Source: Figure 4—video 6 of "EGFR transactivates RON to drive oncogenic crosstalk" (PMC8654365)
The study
The authors use imaging, biochemistry and receptor mutants to ask whether and how two receptor tyrosine kinases from different subfamilies, EGFR and RON, communicate in human cells.

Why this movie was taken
It is one example from two-colour single-particle tracking on the apical surface of live A431 cells (endogenous EGFR) stably expressing HA-tagged RON. RON carries anti-HA Fab quantum dots (QD655, magenta, channel 1); ligand-bound EGFR carries EGF quantum dots (QD605, green, channel 2). One figure legend gives the QD assignment the other way round; the movie caption and methods agree with the colours given here. Overlapping colours look whitish. Cells received 200 pM anti-HA-QD655, then 50 pM QD605-EGF, at 34–36 °C. Widefield, 20 frames per second; printed clock 0 to 15.20 s. Axes in µm; field about 3.3 µm wide. Coloured tails show each dot's previous 10 localizations; the movie captions do not explain the blue outline on them. Brightness and contrast were enhanced.

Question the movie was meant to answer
How do a RON receptor and an EGF-bound EGFR move relative to each other on the living cell membrane, and over what time?

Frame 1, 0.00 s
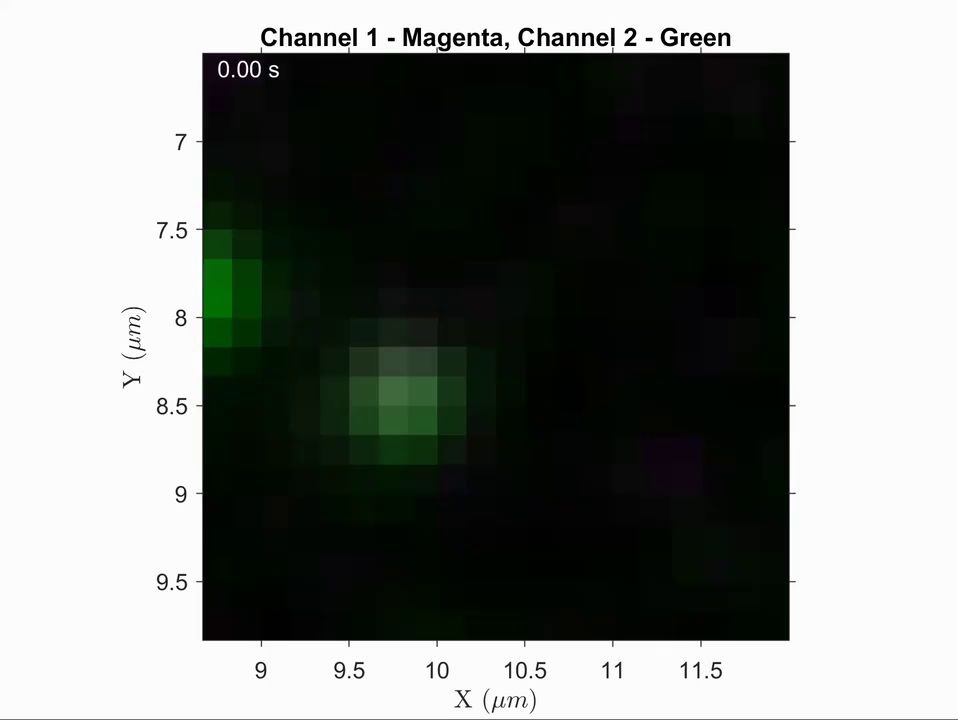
The plasma membrane of an A431 cell carries two receptor tyrosine kinases from different families: EGFR, abundant in this line, and the stably expressed HA-RON. From other work, EGF opens EGFR's extracellular region so that two receptors can dimerize and their kinase domains activate each other, while RON, a MET relative, normally answers to its own ligand, MSP (PMC6399142). Here RON is tagged with a Fab and no MSP is mentioned, so the probe should report RON's position without mimicking its ligand; the EGF quantum dot both marks and engages EGFR. The experiment asks whether the two merely pass each other as they diffuse or travel together, as members of one complex would.

At the start, one EGF-bound EGFR and one RON probably already lie close together, since their signals overlap in a single blurred spot, with centres only about 0.1 µm apart. A second EGF-bound EGFR sits at least 1.2 µm away, at the edge of the field, with no detectable RON. Overlap within a diffraction-limited spot places the pair within a few hundred nanometres, which does not show binding; chance proximity remains possible. Most receptors are probably unlabelled at these probe doses, so unseen partners may be present. Only sustained, correlated motion would argue for a complex.

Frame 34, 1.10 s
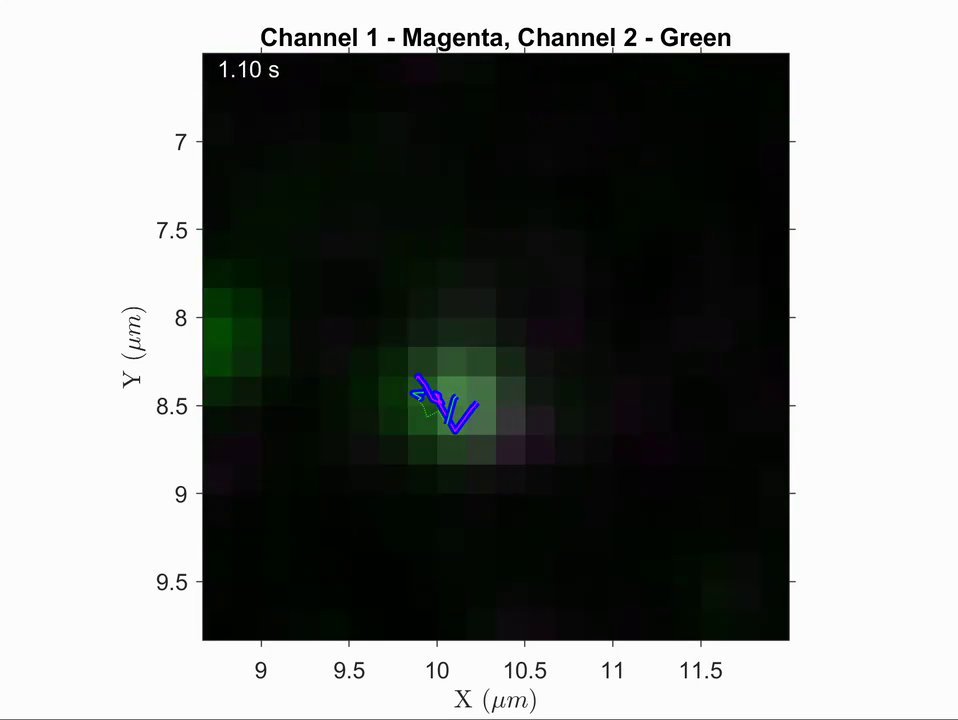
The EGF-bound EGFR and RON keep each other's company for this first second, moving as one complex probably would. For most of it both jitter within a patch roughly 0.2-0.3 µm across, their tails crossing repeatedly. RON goes dark at 0.85-0.90 s and is back at 0.95 s within 0.1 µm of EGFR, so quantum-dot blinking explains the gap more simply than departure and return. Then, by 1.10 s, both shift roughly 0.2 µm the same way. That shared step says more than overlap alone, because independently diffusing receptors would tend to separate, although a common membrane compartment or local membrane movement could also carry both. The slow wandering fits a receptor assembly hindered by the cortical actin meshwork or held in a membrane domain; in other work, EGF-bound EGFR is more confined than the receptor population as a whole (PMC10170156). The tails do not coincide exactly, as expected from localization error and a probe on each receptor, so brief separations cannot be excluded.

The neighbouring EGFR offers a contrast: a RON appears about half a micrometre from it, then is gone by about 0.8 s without merging, through blinking or by leaving the field.

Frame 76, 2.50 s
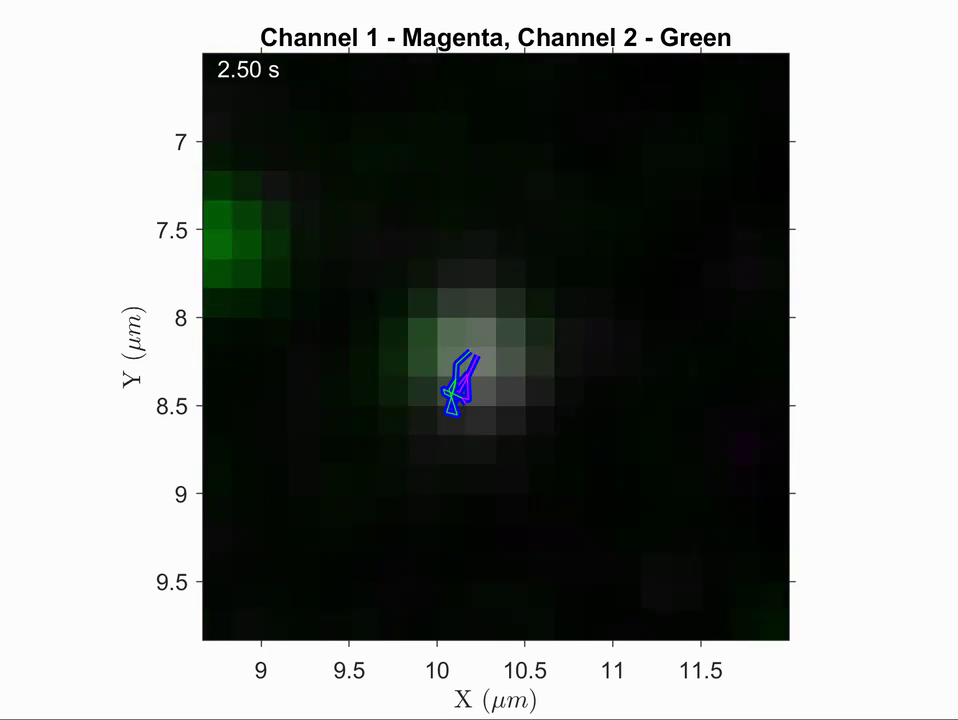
The EGF-bound EGFR and RON now share a whole path, which makes physical coupling more likely than a chance encounter. After lingering in one small patch until about 1.55 s, both swing roughly 0.25 µm to one side by 1.80 s, loop back by 2.05 s, then move off together in a new direction by 2.50 s, with their tails running nearly parallel, within about 0.1 µm. Two independent receptors would rarely repeat each other's turns, so a complex, direct or bridged by other proteins, probably carries them; a shared confining domain fits less well but remains possible. The out-and-back loop suggests a mobile complex that is still hindered locally.

The balance of the two signals swings between EGFR and RON while the tracks stay together, so this is probably quantum-dot blinking rather than unbinding. The lone EGFR drifts about 0.5 µm, partly in the direction of the pair's last step, so local membrane movement could contribute to that step.

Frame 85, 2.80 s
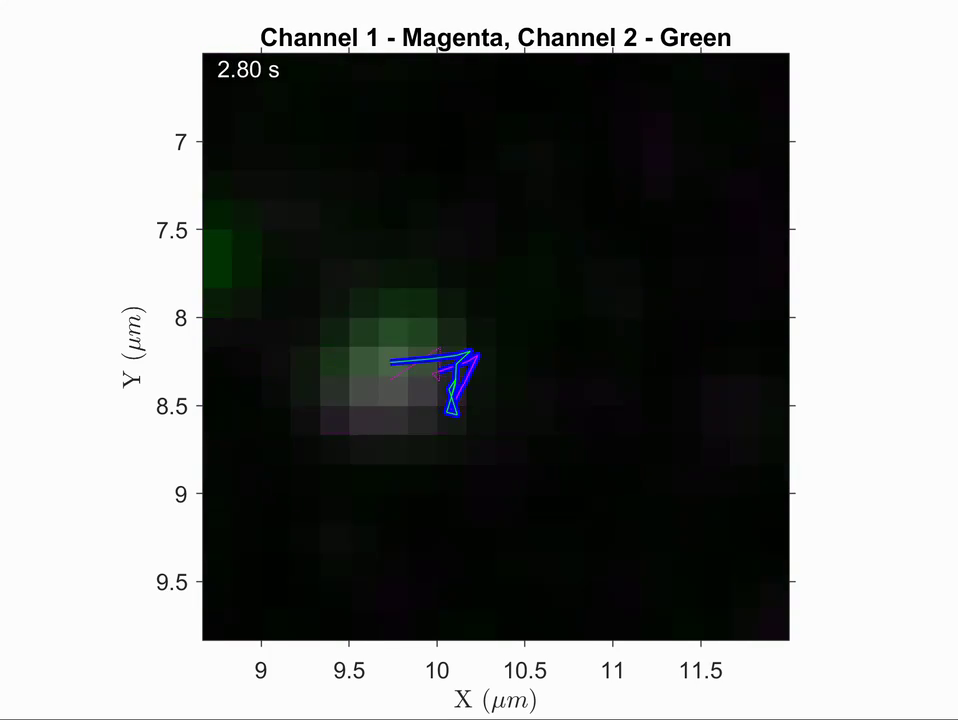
The EGF-bound EGFR and RON stay together through a larger excursion, turning back from their last step and moving about 0.45 µm in 0.3 s, which strengthens the case for a mobile complex. They shift together until 2.60 s, then EGFR's signal falls to about a fifth of its usual strength at 2.70 s and a third at 2.75 s while RON jitters; what little EGFR signal can be placed lies within about 0.1 µm of RON. At 2.80 s RON jumps roughly 0.3 µm and EGFR, bright again, lies within about 0.1 µm of it.

This looks like quantum-dot blinking, supporting the earlier reading: EGF usually stays bound for far longer than 0.1 s, and a new arrival exactly beside RON would be unlikely. EGFR's position is poorly known while it is faint, so a very brief separation remains possible. The jump suggests the pair slipped past a local barrier, perhaps in the actin meshwork. The lone EGFR stays within about 0.1 µm as the pair moves, so local membrane drift is an unlikely cause, although it sits at the field's edge where its position is less certain.

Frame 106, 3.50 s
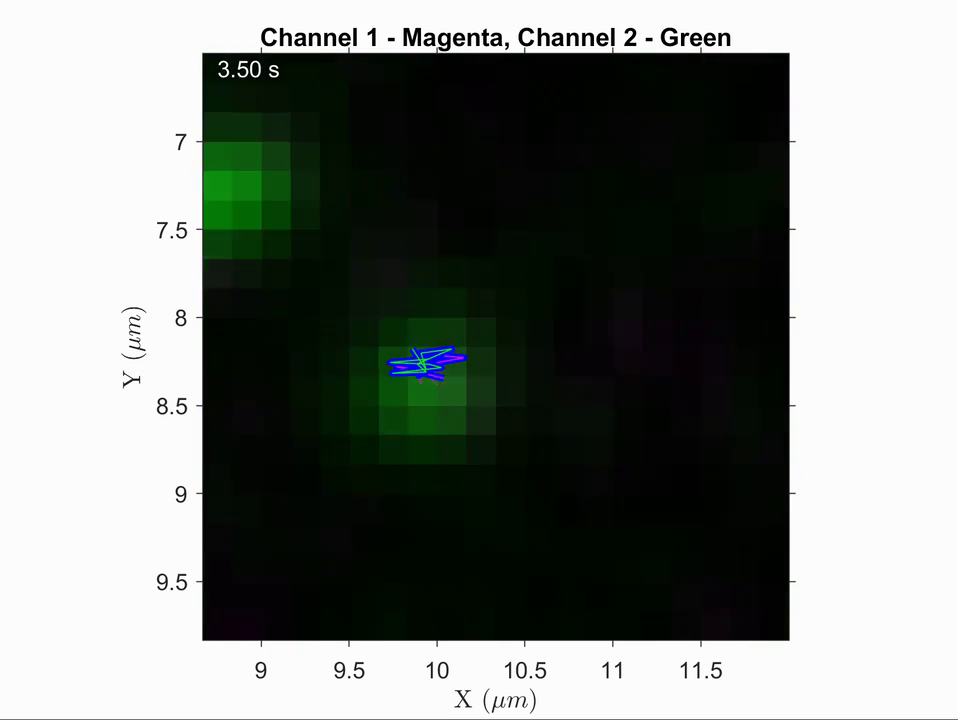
The EGF-bound EGFR and RON bounce back and forth over the same short stretch of membrane and then settle together, probably as one complex held in a small domain. The jump at 2.80 s reverses within 0.05 s; the pair leaps out again to the same spot at 2.95 s and is back by 3.00 s, each leg 0.2-0.3 µm and made by both receptors. Their tails fold over one another within a patch about 0.4 µm long and 0.2 µm wide, and the steps then shrink. This immediate return weakens my suggestion that the pair had slipped past a barrier; a tether or corral that pulls or reflects the complex back fits better.

The lone EGFR brightens by 3.30 s and from 3.15 to 3.50 s shifts about 0.4 µm away from the pair, which barely moves. The two therefore do not ride a common membrane drift here, so shared transport explains the pair's companionship less well, though a local confining domain still could.

At 3.45-3.50 s RON's signal has nearly gone while EGFR's persists. Quantum-dot blinking is likely, given their overlap at 3.40 s, but this dark moment cannot rule out separation; RON reappearing beside EGFR would favour blinking.

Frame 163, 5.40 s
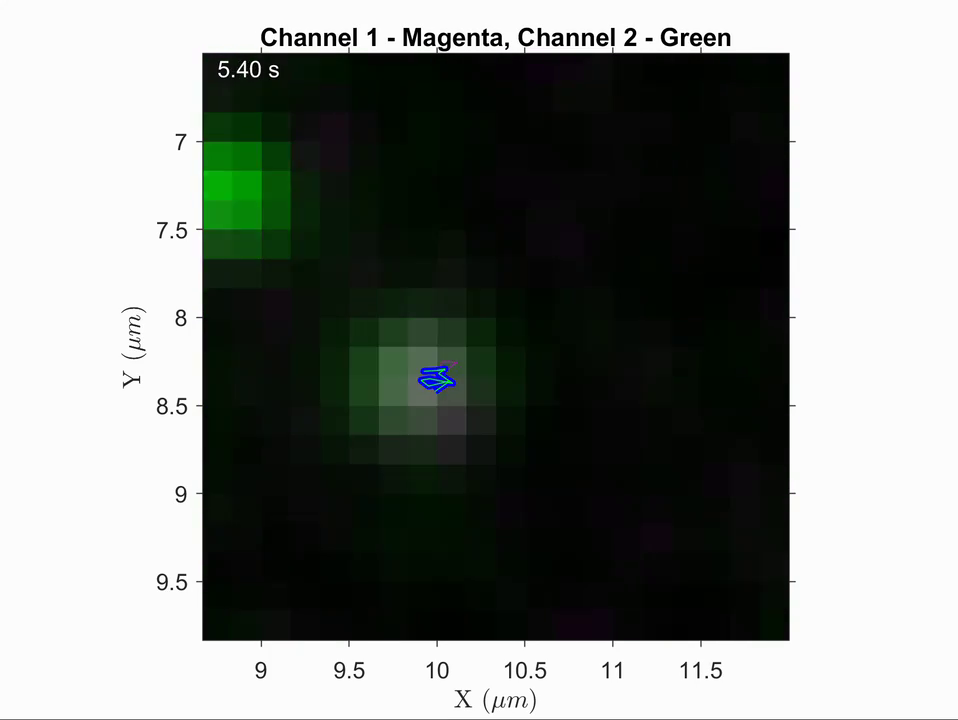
The EGF-bound EGFR and RON remain together and now barely travel, as a complex held at one membrane site probably would. RON's signal is back within 0.1 µm of EGFR at 3.55 s, which favours blinking over separation at 3.50 s. From then on their joint signal stays within roughly 0.2 µm, tighter than the 0.4 µm patch before, and its steps are about half as long. RON's share leans to different sides of EGFR's at 4.45 and 5.05 s, by less than 0.1 µm, but they overlap again afterward, so localization noise or small movements of the two probes explains this better than unbinding. The tails scarcely change between some moments, so they add little independent evidence of step-by-step correlation here.

Meanwhile the lone EGFR wanders about 0.3-0.4 µm out and back, so the membrane nearby is still permissive and the pair's arrest is local. Actin corralling, scaffold binding or capture by a clathrin-coated pit could each hold it; none is labelled. In other work, single EGFRs switch every second or so between free, confined and immobile states, the immobile ones often in clathrin-coated pits (PMC4648588). Shared confinement alone also remains possible.

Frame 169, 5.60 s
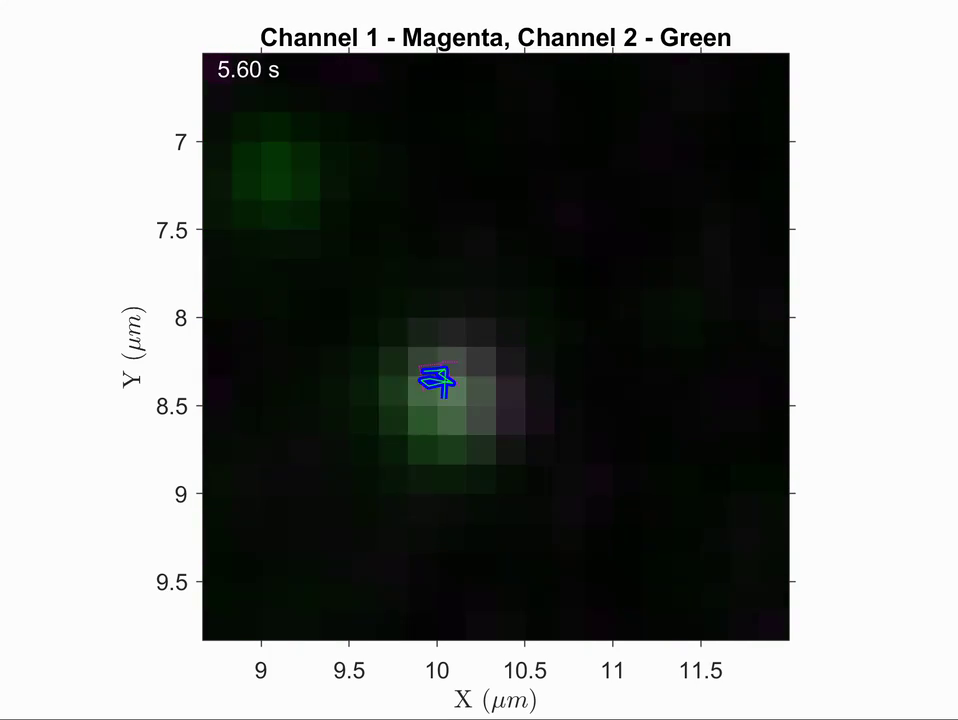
The EGF-bound EGFR and RON stay together at the same membrane site, and the hold on them still allows small movements. Their joint signal shifts only about 0.15-0.2 µm over 0.2 s, most of it in the last step, which is close to the jitter seen earlier and is not clear evidence of release. RON's signal strengthens at 5.55 s and sits slightly to one side of EGFR's, but the two overlap again at 5.60 s. Probe flicker and localization noise explain this better than dissociation and rebinding within 0.05 s.

The lone EGFR moves about 0.3 µm in the same time, mostly by 5.50 s, so it still explores more membrane than the pair. It then dims sharply although it is now farther inside the field. Leaving the field cannot explain this, so quantum-dot blinking is likely, though movement out of focus is possible. EGF unbinding would usually remove the spot rather than leave it dim in place.

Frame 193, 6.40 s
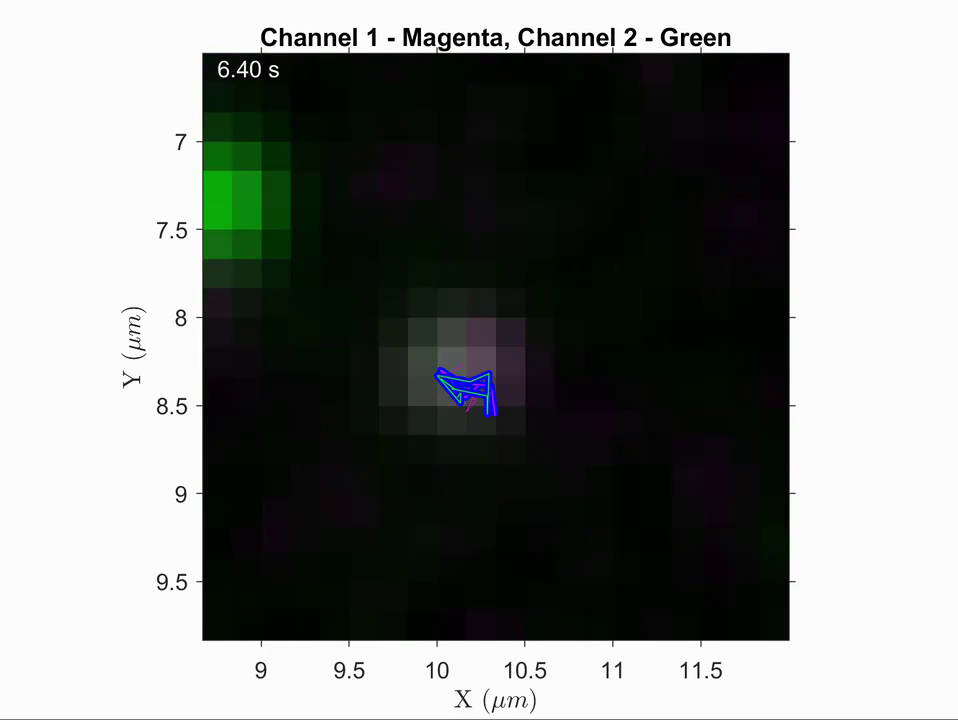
The EGF-bound EGFR and RON end their arrest with a short joint excursion and come back, so the complex is probably tethered or corralled rather than immobile. From 5.75 to 5.85 s the pair steps about 0.2 µm away from its resting site, both tails extending along nearly the same line, and by 6.00-6.05 s it has returned. It then does not settle as tightly as before: until 6.40 s both receptors make further joint steps of about 0.2 µm within a patch roughly 0.25 µm across. Reversals shared by both receptors again favour coupling, although the tails hardly change after 6.15 s and add little there.

RON's signal dominates at the far point of the excursion, but EGFR's stays visible within about 0.05 µm of it, so EGFR's quantum dot probably dimmed briefly without the pair separating.

As the pair steps out, the lone EGFR moves the opposite way, eventually drifting about 0.4 µm to the field's edge, which argues against common membrane drift. Its signal is strong again at 6.40 s, supporting blinking rather than EGF loss as the cause of its earlier dimming; a change in focus remains possible.

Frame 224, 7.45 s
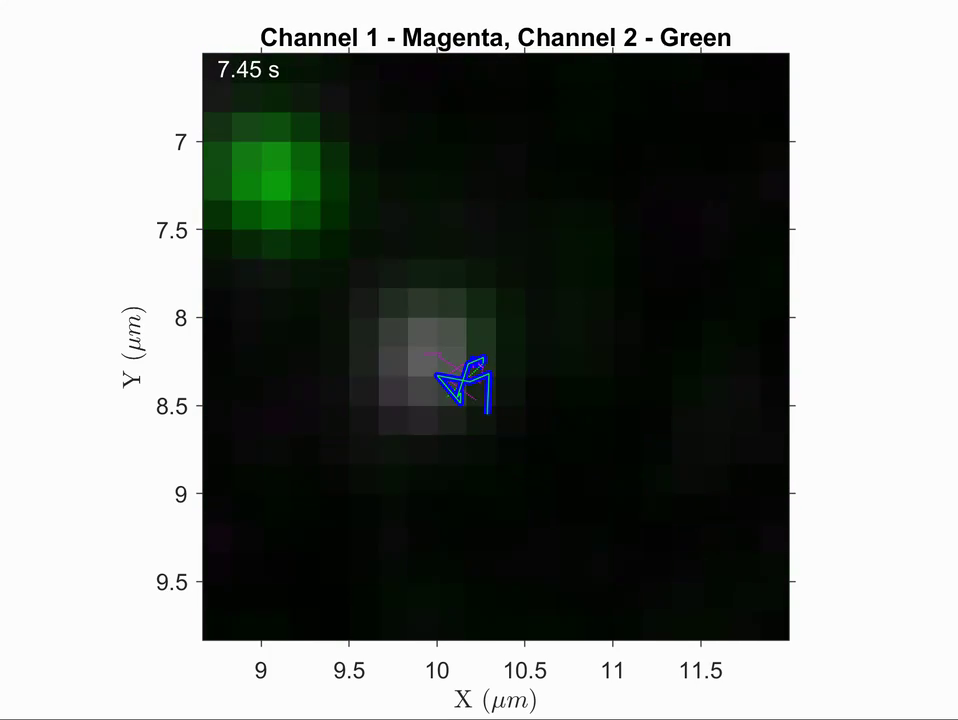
The EGF-bound EGFR and RON probably stay joined through RON's longest dark spell so far. RON is bright at 6.60 s, dark from 6.65 to 7.25 s, barely visible at 7.30 s, and bright again at 7.35 s. Meanwhile EGFR does not rest: it crosses about 0.45 µm in a quarter of a second and wanders back, yet RON reappears within about 0.05 µm of it, roughly 0.25 µm from where RON was last seen. Quantum-dot blinking on a RON carried along with EGFR explains this more simply than departure and return, or a second labelled RON arriving, but RON's path is unmeasured for about 0.65 s. A shared corral could also have kept an unbound RON nearby.

The outlined tails barely change while EGFR's spot moves, apparently because they extend only when both receptors are located, so their stillness does not mean receptor arrest.

The lone EGFR returns about 0.3 µm inward from the field's edge while the pair ends slightly displaced the other way, again arguing against common membrane drift.

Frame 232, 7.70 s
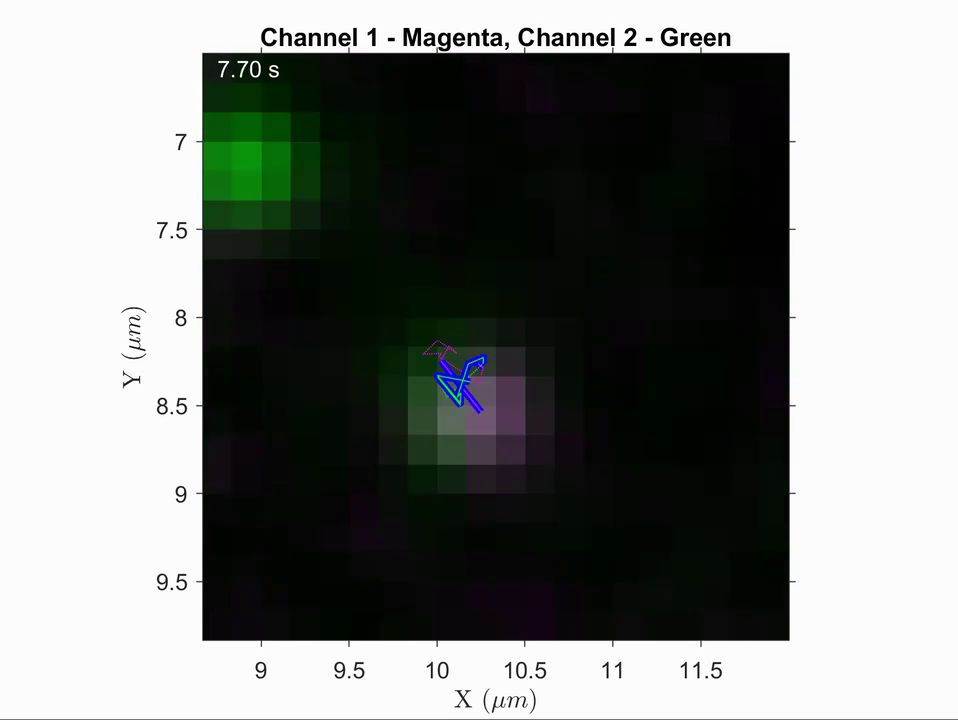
The EGF-bound EGFR and RON probably make another joint shift as one loosely corralled complex. After 7.60 s RON moves about 0.35-0.4 µm, and at 7.70 s EGFR lies beside it, about 0.1-0.2 µm away. The pair lands near a spot where EGFR's own tail shows it had been shortly before, so hindered back-and-forth movement still fits better than escape.

EGFR's signal fades while RON's persists at 7.55-7.60 s, the reverse of RON's recent dark spell, then returns with RON at 7.65 s. Quantum-dot blinking explains this well: the lone EGFR stays bright at 7.60 s, so a general loss of focus is unlikely. At 7.65 s EGFR's share leads in the direction of the shift, but by 7.70 s RON lies to its other side. Localization noise and probe flicker could cause that swap, though a brief, loose association cannot be excluded.

The lone EGFR edges about 0.15 µm away from the pair, so common membrane drift again explains little.

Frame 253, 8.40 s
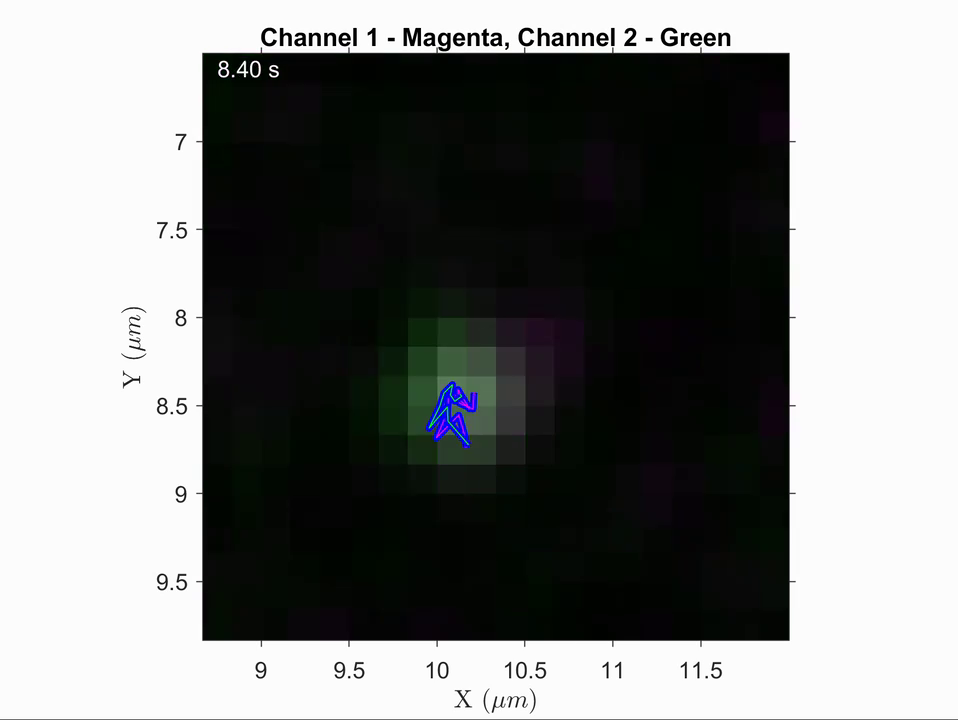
The EGF-bound EGFR and RON behave as one loosely held complex again, making a wider joint zigzag and coming back. The slight offset seen at 7.70 s persists at 7.75 s and closes by 7.80 s, so localization noise now explains it better than loosening of the pair. Together they step back by 7.75 s, swing about 0.35 µm to their farthest point at 7.90 s, cut roughly 0.2 µm sideways by 8.05 s, then return to the middle of their patch by 8.15-8.25 s. Both new tails carry these turns, nearly side by side, which an EGFR and a RON diffusing independently inside a shared corral would be less likely to reproduce. The quick return still suggests a tether or an actin corral, neither of which is labelled.

Both signals stay on through this run, so here neither path has to be guessed across a dark gap.

The lone EGFR stays bright until 8.10 s, edges about 0.15 µm away from the pair, dims by 8.25 s and is absent at 8.40 s. Blinking, exit from the field and EGF loss all remain possible; its return would favour the first two.

